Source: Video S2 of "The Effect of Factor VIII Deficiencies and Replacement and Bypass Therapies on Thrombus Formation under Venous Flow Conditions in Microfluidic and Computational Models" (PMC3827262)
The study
The authors perfuse human whole blood from healthy controls and people with hemophilia A (factor VIII deficiency) through microfluidic channels over a surface patterned with type 1 fibrillar collagen and lipidated tissue factor, and measure platelets and fibrin on it. A computational model is used to estimate thrombin.

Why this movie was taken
It is one of four comparable movies (control, mild, moderate, severe deficiency). This one is blood from an individual with mild hemophilia, factor VIII 11.1% of normal pooled plasma, untreated as far as stated. Blue: platelets (Pacific Blue anti-CD41). Green: Alexa Fluor 488-labelled fibrinogen added to the blood, reporting fibrin(ogen). Single overlay panel, fluorescence microscopy, 40X, at the upstream edge of the collagen-tissue factor patch. Flow is from top to bottom, wall shear rate 100 s−1. The printed clock runs from 00:00:04 to 00:04:49 over 23 frames, about 13 s apart (the methods state 10 s). Scale bar 50 µm.

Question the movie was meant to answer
How do the platelet and fibrin(ogen) signals on the surface change over about 5 min of flow, and where does each appear?

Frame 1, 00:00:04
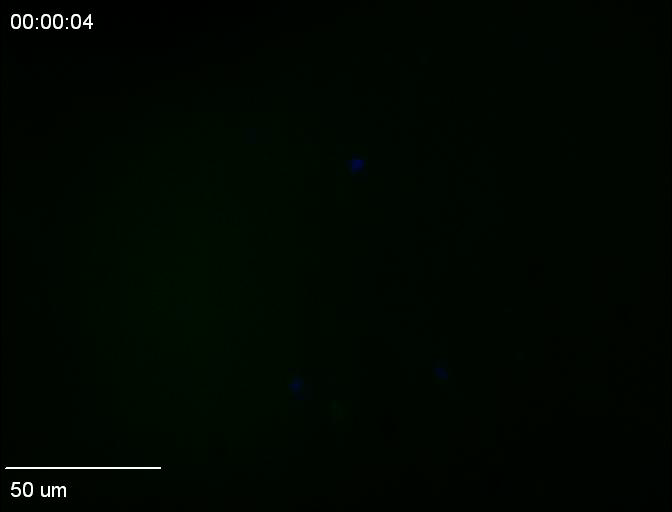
Blood with 11.1% of normal factor VIII is beginning to meet a surface that mimics an injured vessel wall, and hemostasis there has barely started. Platelets normally catch on collagen through von Willebrand factor and their own collagen receptors, then activate and recruit more platelets. Tissue factor, with factor VIIa, generates factors Xa and IXa and a little thrombin. Thrombin activates factor VIII, which joins IXa on activated platelet membranes to make the tenase complex. The resulting Xa drives a much larger burst of thrombin, which turns fibrinogen into fibrin. Venous flow at 100 s⁻¹ delivers platelets and substrate but also carries enzymes away, so the experiment asks how much clot this limited tenase can support.

At 4 s, only three small, well-separated CD41-positive spots mark the surface, probably single platelets or tiny clusters in first contact with collagen. CD41 identifies platelets whether or not they are activated, and one frame cannot show that they are firmly attached. Labelled fibrinogen gives only a faint haze, probably from flowing plasma, and one dim spot near a platelet; no fibres are visible. Later, fibrinogen signal confined to platelets could be integrin-bound fibrinogen, whereas fibres would indicate thrombin-made fibrin.

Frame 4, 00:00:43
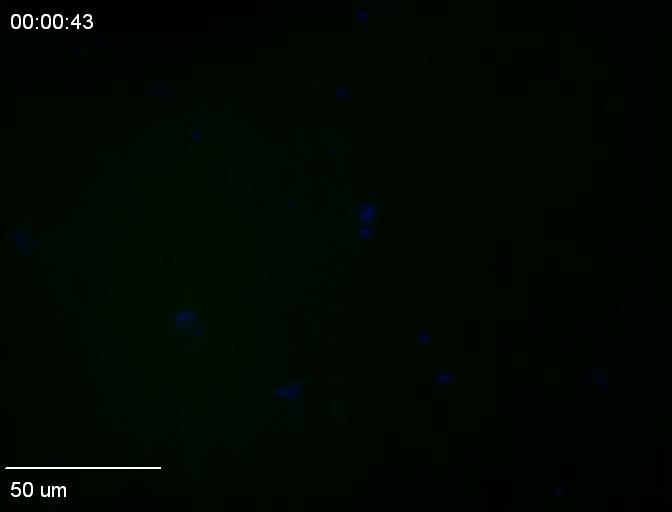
Platelets are now being caught and held at a few sites, and some contacts seed small aggregates, while others fail. One of the three early platelets has held its place since 4 s and another has moved only a few micrometres. The third site emptied by 17 s as a CD41 spot appeared about 16 µm downstream, so that platelet either slid along the collagen before catching or was replaced by another. Two more platelets present at 17 s were gone by 30 s. Brief von Willebrand factor tethers would give such losses, with firm arrest needing collagen receptors and activated integrins.

Retained sites then grow. The downstream spot becomes two-lobed and has a close neighbour by 43 s, and two other sites broaden beyond single-platelet size, probably through released ADP and thromboxane. About a dozen CD41-positive sites are now visible, many of them new. Fibrinogen signal shows no clear rise and no fibres. This early adhesion probably needs little factor VIII.

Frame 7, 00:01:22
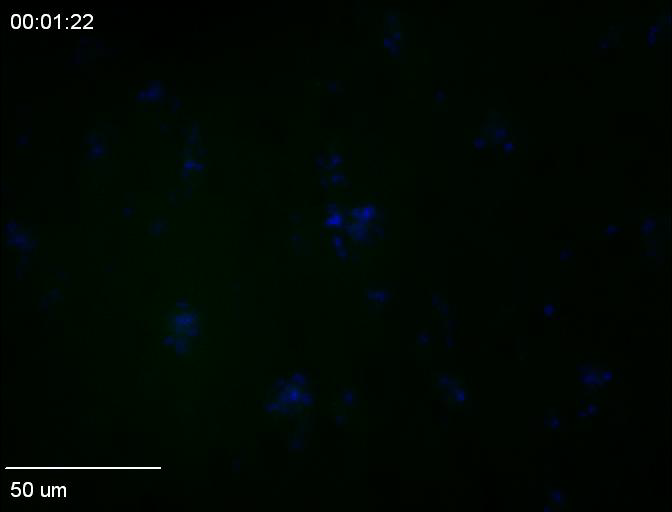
Platelet recruitment has shifted from scattered arrests to aggregate growth, because platelets already on the surface are now helping to hold new arrivals. The established sites change little until 56 s, then grow quickly. By 82 s the two downstream aggregates are lobed clusters roughly 13-17 µm across, with individual platelets still distinguishable. Beside the central pair, a second cluster appears by 69 s about 10 µm away and brightens, and more platelets line up along the flow there, possibly on a shared collagen fibre.

Released ADP and thromboxane probably activate passing platelets, whose αIIbβ3 integrins are then bridged by fibrinogen or von Willebrand factor; early thrombin could contribute. Not every contact amplifies: one retained site remains about single-platelet size, and two upstream platelets had left their places by 56 s. First contacts also continue, so the occupied sites roughly triple, from about a dozen at 43 s to more than 35.

Fibrinogen is just becoming detectable over the largest aggregates, faintly and only where platelets are, as expected if activated αIIbβ3 is binding it. No fibres are visible, so any thrombin made so far has not produced recognizable fibrin.

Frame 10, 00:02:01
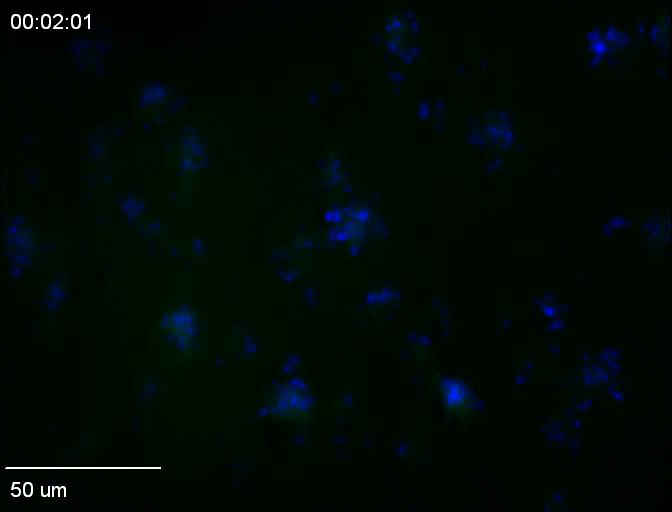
Platelet aggregates are now thickening as well as spreading, and fibrinogen is collecting on them more plainly. CD41-positive area roughly triples between 82 and 121 s as older clusters widen and new ones fill in, including at the field's upstream edge. By 95 s new platelets largely fill the gap between the central pair, making one cluster about 19 µm across, and a site that looked like a single platelet at 82 s gains neighbours. Downstream, a dim group fills in by 108 s, then brightens sharply by 121 s with little increase in footprint, and its platelets blur together. Stacking into the flow, tighter packing or both would explain this, probably driven by ADP and thromboxane, with thrombin possibly contributing.

That aggregate also gains the clearest fibrinogen halo, with a very faint streak toward its upstream neighbour from 95 s; the other large clusters strengthen too, but more slowly and mostly over their platelets. αIIbβ3-bound fibrinogen could explain the platelet-associated part. The streak crosses a stretch with almost no CD41, so it may be early fibrin, made where platelet membranes support tenase and prothrombinase and packing shelters thrombin from flow, but no distinct fibre network is visible, so a thrombin burst is not established.

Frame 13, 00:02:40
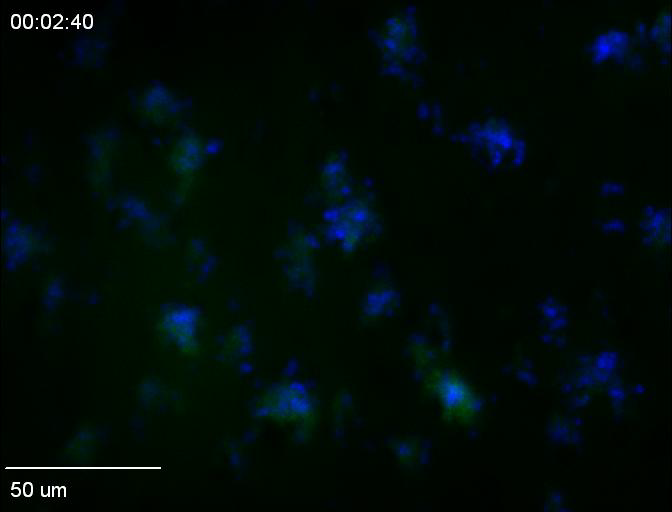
Fibrinogen is now accumulating faster than platelets at selected aggregates, which makes local thrombin and early fibrin more likely. Around the compact downstream aggregate, the halo strengthens at each step. The faint streak toward its upstream neighbour becomes a patch by 147 s and joins the halo by 160 s, spanning about 30 µm. Other aggregates gain weaker signal, several on their downstream sides, where slower flow probably retains thrombin and fibrin monomer.

Several CD41-rich clusters, including one that brightened sharply by 134 s, carry little fibrinogen, so αIIbβ3 binding alone explains the pattern poorly. Local differences in tissue factor, platelet procoagulant activity or packing could decide where tenase and prothrombinase work, although uneven illumination may exaggerate the contrast. The signal remains diffuse, without resolvable fibres.

Platelets meanwhile keep filling gaps: the central aggregate nearly merges with its upstream neighbour, and a new site appears at 134 s and persists, so recruitment continues.

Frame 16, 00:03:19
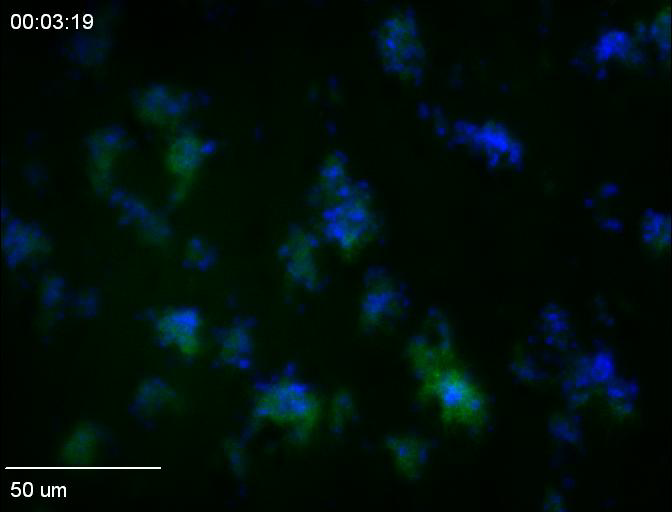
Fibrin is now probably forming around many aggregates, not just one, as thrombin generated on platelet membranes continues to act. At the compact downstream aggregate the fibrinogen signal brightens in every frame and, with its upstream patch, spans roughly 40 µm, while the CD41-rich core barely enlarges. Signal extending well beyond the platelets favours thrombin-made fibrin over fibrinogen held by αIIbβ3. A downstream trail from one upstream aggregate also strengthens, as expected if flow carries thrombin and fibrin monomer into its lee. Individual fibres are still not clearly resolved.

Aggregates with weak fibrinogen signal, including those at the field's edges, also gain steadily. The elongated CD41-rich cluster is one of them: its dense platelets dominate the overlay, but fibrinogen lies over most of the cluster, at about a quarter of the level at the compact core. There the signal hardly extends beyond the platelets, so αIIbβ3-bound fibrinogen could still account for it.

Platelet recruitment continues elsewhere: CD41-positive area grows by roughly 40% from 160 s, with platelets filling the elongated cluster's upstream end by 185 s and enlarging the clusters downstream near the field's edge. Platelet density and fibrin formation are thus locally uncoupled in amount. Residual factor VIII may be supporting tenase, but this movie alone cannot separate that from tissue factor-driven Xa.

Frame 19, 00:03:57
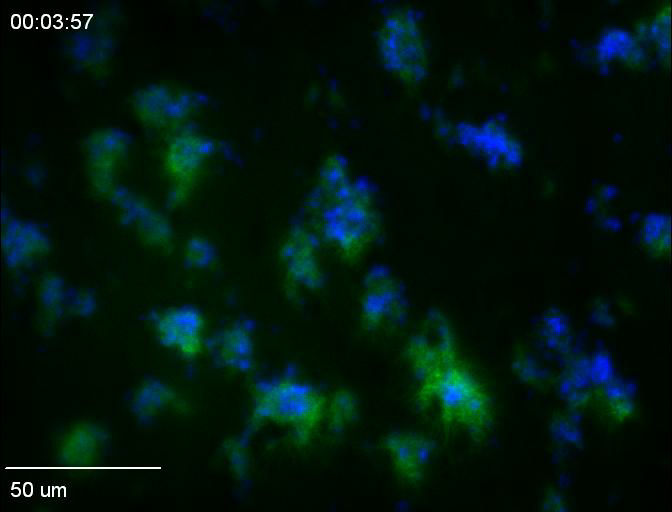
Fibrin is now polymerizing into fibres, which makes thrombin activity at the aggregates much more secure than the earlier diffuse signal did. By 211 s a thin strand trails downstream from the compact aggregate; from about 224 s finer ones fringe it, and by 237 s they extend several micrometres past its platelets, some sideways and some along the flow. Similar faint strands appear at the downstream tip of the central aggregate. αIIbβ3-bound fibrinogen would not project beyond platelets like this. Thrombin has probably cleaved enough fibrinogen for monomers to assemble into protofibrils and bundle faster than flow removes them.

Fibrinogen signal also strengthens at most other aggregates, including the downstream margin of the late-starting cluster near the field's edge. The elongated CD41-rich cluster takes part: its fibrinogen signal rises by about two thirds and follows the whole cluster, but without the radiating fringe. Dense platelets alone therefore do not set how much fibrin forms.

Platelets are still arriving, filling the gap beside the central aggregate and widening several clusters, so CD41-positive area grows by roughly a fifth. Fibrinogen-positive area about doubles in the same interval, so fibrin growth now outpaces platelet recruitment.

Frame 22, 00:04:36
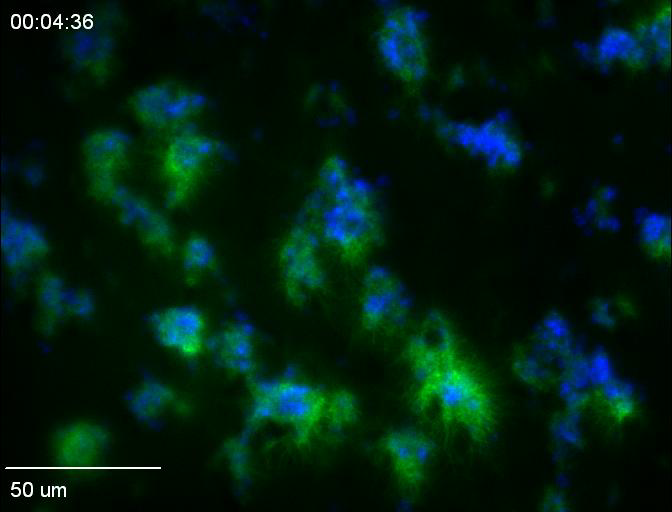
Fibrin is now growing into a fringe around the aggregates, so enough thrombin is still being made or retained there to convert fibrinogen despite flow and inhibitors such as antithrombin. Around the compact downstream aggregate, strands become denser and longer at each step, with no plateau. They radiate from its flanks as well as its downstream end, so growth is not confined to the lee. Existing fibres may help by giving new protofibrils something to join. Fibrin also binds thrombin reversibly (PMC6695209), which could hold some of the enzyme in place while limiting how much escapes.

By 263 s fine strands also fringe the central aggregate's downstream margins and the small aggregate beyond it. Faint fibrin signal enters the gaps between them and runs from the small aggregate to the compact one's upstream patch, which could eventually link separate clots, although glow from above and below focus may exaggerate the contact.

Platelets add more slowly, filling gaps in the late-starting cluster near the field's edge and joining a few sparse sites, so CD41-positive area rises by about 15%. The elongated CD41-rich cluster now carries fibrinogen over its whole length, still well below the compact aggregate and without an obvious fringe. Fibrin can therefore form at 11.1% factor VIII, but how far it is reduced needs the control.

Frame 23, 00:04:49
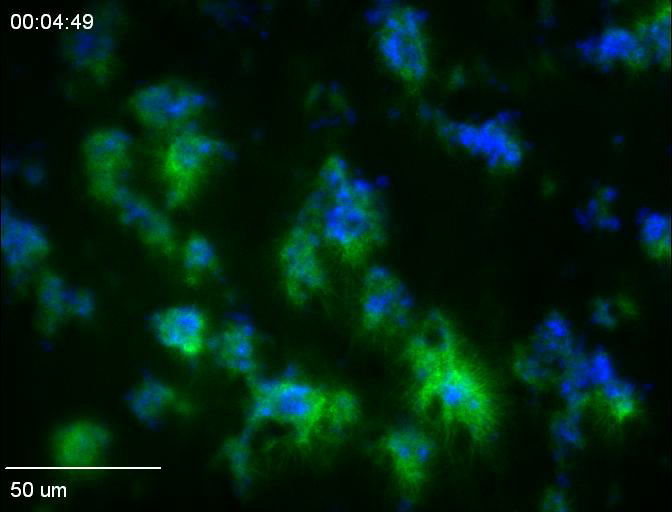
Fibrin is still extending at the last time point and shows no sign of a plateau, so thrombin is still acting and fibrinogen is still being supplied. Fine strands on the flanks of the compact downstream aggregate become more distinct and slightly longer. Faint fibres aligned with flow now show more clearly in the lee of the central pair and below the small aggregate beyond it. This is probably continued protofibril growth and bundling, with flow orienting the free strands, although a small focus shift could sharpen them too. Faint fibrin signal now runs across the gaps between the central pair, the small aggregate and the compact one, so neighbouring clots are beginning to be tied together, but no single fibre can be followed securely from one to the next.

Platelet footprints hardly change in this step beyond a small addition at the upstream end of one aggregate. The elongated CD41-rich cluster is covered by fibrinogen signal too, at roughly a quarter of the level over the compact core. Over about 5 min, then, platelets accumulated first as separate aggregates, and fibrin followed unevenly over and around them, leaving most open collagen-tissue factor surface without visible fibrin.

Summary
Platelets catch on collagen and recruit others, probably through ADP, thromboxane and αIIbβ3. Tissue factor-driven coagulation, amplified by factor VIII-dependent tenase on platelet membranes, makes the thrombin that turns fibrinogen into fibrin. Neither thrombin nor tenase is imaged here.

At 4 s three small CD41-positive spots mark the surface. By 43 s some contacts have been lost and others have begun to grow, and by 82 s more than 35 sites are occupied, with lobed aggregates that carry only a trace of fibrinogen. Platelets then thicken and join these clusters. Fibrinogen becomes clear over the larger aggregates at about 95-121 s, most strongly at one compact downstream aggregate. By 160 s its halo spreads beyond the platelets, and from about 211-224 s fine strands make fibrin, and therefore thrombin activity, the best explanation. Fibrin grows to 289 s without a plateau while platelets add more slowly. Platelets thus build separate islands first; fibrin follows unevenly over and around them and begins to reach between neighbours.

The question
Both signals rise, platelets first. CD41-positive area is below 1% of the field at 43 s and reaches about 8% at 160 s, 14% at 237 s and 17% at 289 s, so growth slows without stopping. Fibrinogen signal is barely detectable over the largest aggregates at 82 s, plain at 121 s, obvious by 160 s and still rising at 289 s. It lies over platelets, at their downstream margins and, as fibres, on their flanks; roughly two thirds or more of the platelet-free surface stays dark.

The movie answers timing and location clearly for this field; amounts depend on display threshold and uneven illumination. In the companion control movie, fibrin spreads between the platelets as fibres aligned with flow and covers nearly the whole field by about 200 s. Here it is still confined to aggregates and their surroundings then. In the moderate and severe movies it remains small patches at about 5 min. That order fits reduced fibrin formation with less factor VIII, but these are single movies whose exposure may differ, so the size of the effect is not measured.

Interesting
1. Fibrin is unequal between platelet-rich clusters. At 289 s the compact aggregate's core has roughly four times the fibrinogen signal of the elongated cluster, although their CD41 is similarly bright and the local background is equal. The elongated cluster is coated all over but lacks an obvious fringe, so αIIbβ3-bound fibrinogen may make up more of its signal. Local tissue factor or platelet procoagulant activity could differ. In other venous-shear thrombi, labelled fibrinogen covered platelets with little overlap with annexin A5 (PMC2861630), so fibrin need not mark where thrombin is made. I am confident of the contrast but not of the cause. Labelled tissue factor, annexin V and a thrombin inhibitor would test this.

2. A rounded, fibrinogen-rich body near the field's downstream edge grows from a faint streak at 121 s. Dim CD41 accompanies it from about 134 s and rises slowly, while fibrinogen rises much more. It may be a fibrin-covered platelet cluster lying out of focus, procoagulant platelets, or include a leukocyte. Identity is uncertain. Confocal stacks with CD45 and annexin V would distinguish these.

3. Fibres radiate sideways from the compact aggregate as well as downstream. Thrombin may persist in a slow-flow layer around it, or fibres may follow collagen. I am fairly sure of the pattern. Collagen imaging, a thrombin sensor and varied shear would test it.

